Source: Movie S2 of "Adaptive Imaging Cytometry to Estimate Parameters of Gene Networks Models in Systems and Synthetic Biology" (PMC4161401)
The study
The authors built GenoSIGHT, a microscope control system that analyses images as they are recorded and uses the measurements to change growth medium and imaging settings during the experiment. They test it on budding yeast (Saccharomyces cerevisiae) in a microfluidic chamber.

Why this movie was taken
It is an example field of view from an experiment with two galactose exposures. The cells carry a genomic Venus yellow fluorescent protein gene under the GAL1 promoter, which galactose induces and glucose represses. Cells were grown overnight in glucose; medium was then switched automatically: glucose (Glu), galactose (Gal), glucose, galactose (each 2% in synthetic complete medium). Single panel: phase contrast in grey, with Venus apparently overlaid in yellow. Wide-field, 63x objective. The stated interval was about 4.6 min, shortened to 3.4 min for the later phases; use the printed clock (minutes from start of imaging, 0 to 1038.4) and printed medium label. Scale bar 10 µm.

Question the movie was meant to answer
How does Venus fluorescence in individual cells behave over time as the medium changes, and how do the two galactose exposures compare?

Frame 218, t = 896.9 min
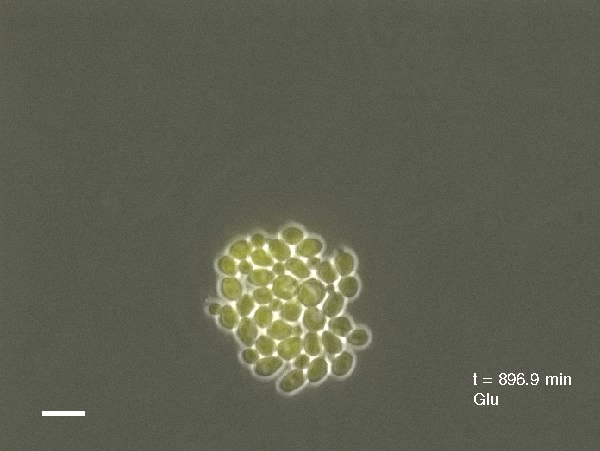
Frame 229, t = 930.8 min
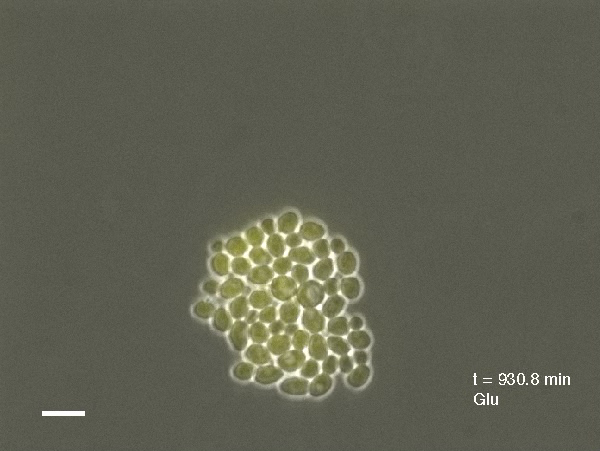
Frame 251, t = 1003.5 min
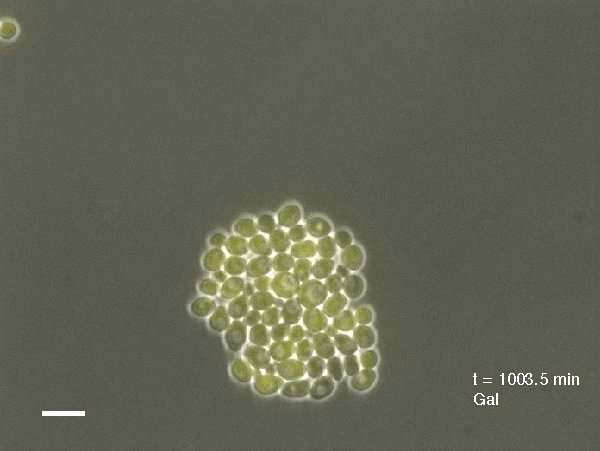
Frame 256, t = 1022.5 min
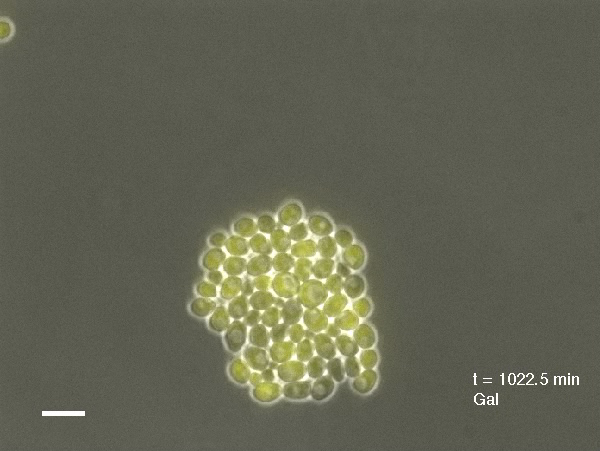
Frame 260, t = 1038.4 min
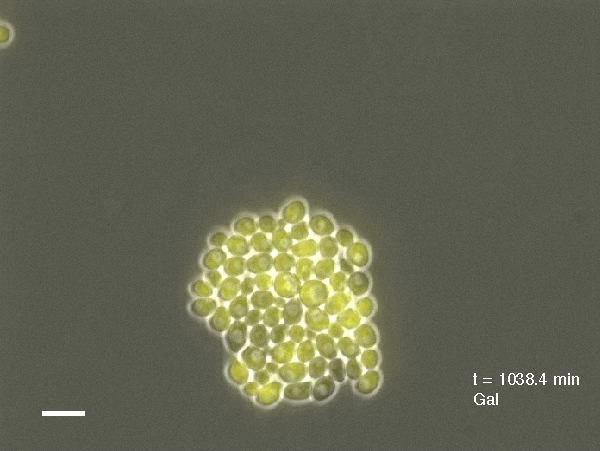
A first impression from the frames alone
Reinduction is a mosaic not explained by residual Venus or edge position. Frames: uniformly faded cells diverge into bright and dim neighbours; founders deep inside brighten while some margin cells stay dim, and the earlier comparison found residual Venus did not predict gain. Established knowledge: re-induction with memory is often reported as fast and uniform. Inference: a hidden variable such as Gal1/Gal3 dose, cell-cycle stage at the switch, ATP or vacuole state sets response time.

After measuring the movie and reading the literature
Patchy second galactose response in yeast
When one small yeast colony met galactose a second time, 54 of 56 followed cells brightened at least 1.5-fold but by very different amounts, and neither leftover fluorescent protein nor distance from the colony edge showed a clear link to how much each cell gained.

What cannot be shown comes first. The cause of the unevenness is untested: Gal1, Gal3, ATP and cell-cycle stage are not visible in this film, and one colony was counted. The only other movie has no second galactose exposure.

What is seen is an uneven second response. Of 56 followed cells, 54 rose at least 1.5-fold and 42 at least 2-fold. Gains averaged 47 with a spread of 19, from 11 to 97, while measurements a few minutes apart agreed at r = 0.98. Light spilling between neighbours does not explain it: across 15 correction models the spread stayed broad. Bright and dim cells sit side by side.

Two parts of the original wording fail. The cells were not uniformly faded beforehand: their relative spread was 0.30 before and 0.27 at the end. Nor are there responders and non-responders; gains form one broad group. Cells differ in when they start, with a spread of 12 to 15 minutes whatever threshold is used, and late starters rise more slowly. The film stops by rule once half the cells had brightened by half, soon after onset, so small delays show up as large contrasts.

Leftover Venus had no detectable relation to absolute gain (rho 0.02, interval -0.28 to 0.31), and neither did edge distance (0.08, -0.20 to 0.37). A link of 0.4 would have been found 85% of the time, one of 0.3 only about half the time. Other results point the other way. Leftover Venus predicts final level (0.36) and perhaps slightly earlier onset (p 0.053). Gain rises weakly from left to right, even after glow correction. One deep founder gained 74, but the other gained 40, below average.

Recent birth, size and vacuole content did not predict gain. Cells beside new buds gained somewhat more, without significance and with uncertain mothers. Mother-bud pairs were no more alike in gain than other neighbours; their onset times were perhaps more alike (p 0.20).

The paper already plots the fan of traces in Figure 5C, and its Table 2 implies a delay spread near 10 minutes, but its text discusses the faster average. The nearest paper opened describes reinduction as fast, unimodal and fairly uniform, governed mainly by initial Gal1 and Gal3. What remains new is the missing residual-gain link in 56 cells. Verdict: real, graded, largely expected variation; cause undetermined.

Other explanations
1. Glow, thickness or vacuoles as main cause (about 5%). Gain CV 0.37-0.81 over 15 glow models; two of 15 fall slightly below the raw 0.39, the rest are at or above it, and the best kernel is poorly determined. Vacuole rho 0.13, area -0.14.
2. Residual Venus dose (5-10%). No link with gain, power 85% at r 0.4; for it, final level rho 0.36 and borderline earlier onset.
3. Position: medium, flow or illumination gradient (10-15% as contributor). Weak x trend persists after unmixing; residual runs the opposite way along x (rho -0.52), so fixed uneven lighting alone does not fit. x is also confounded with founder lineage.
4. Recent birth (5%). 19 younger v 37 older cells, median 45.2 v 45.1, p 0.79; classed by eye on overlays.
5. Budding. 8 cells nearest a post-switch bud gained 57 v 44 for 48 others, p 0.18; mother assignment by proximity, so only provisional. True cell-cycle stage untested.
6. Lineage state. 22 provisional mother-bud pairs v 72 other neighbour pairs: gain r 0.46 v 0.42 (difference p 0.77), slope 0.43 v 0.50, lag 0.45 v 0.04 (p 0.20). Not supported, underpowered.
7. Gal3, ATP, respiration: not testable here.

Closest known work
Nearest opened: PMC5293160, Gal1p/Gal3p single-cell tracking. Reinduction after 12 h glucose is fast, fairly uniform and unimodal, against a long variable lag after long glucose exposure; initial Gal1/Gal3 proposed as the main controller, with other variables allowed. Same: unimodal fast reinduction. Differs: about 3.7 h glucose; residual GAL1-promoter Venus and colony position compared with gain.
PMC7599190 (opened): review; calls reinduction uniform, and reports from Bheda et al. 2020 (not opened) shorter delay kept by mothers and inherited in mother-daughter pairs.
PMC9633002 (passages opened): repeated Gal1 repression; mentions high variability in galactose induction and shorter reinduction delay.
PMC6211830 (abstract only): glucose-maltose history effect not due to persisting metabolic proteins.
Left as new: only the lack of a detectable residual-gain link in 56 cells of one microcolony; five searches found no such test, and Bheda et al. could contain one.

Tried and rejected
Two automatic segmentations merged cells or split on vacuoles; replaced by hand seeds with watershed. First lag script failed, redone. A seven-variable linear model had in-sample R2 0.14, leave-one-out -0.29: nothing usable as a linear combination. Moran's I positive (0.67 raw, p 0.0003; 0.56 unmixed, p 0.003), but only 11 pairs lie closer than 19 px and neighbours share glow; neighbour similarity may be real. My first draft understated the results against the claim (final level, x trend, fold v edge) and called the glow correction always widening; corrected after a check. Many tests were run without multiple-testing correction, so p values near 0.03 are weak either way.

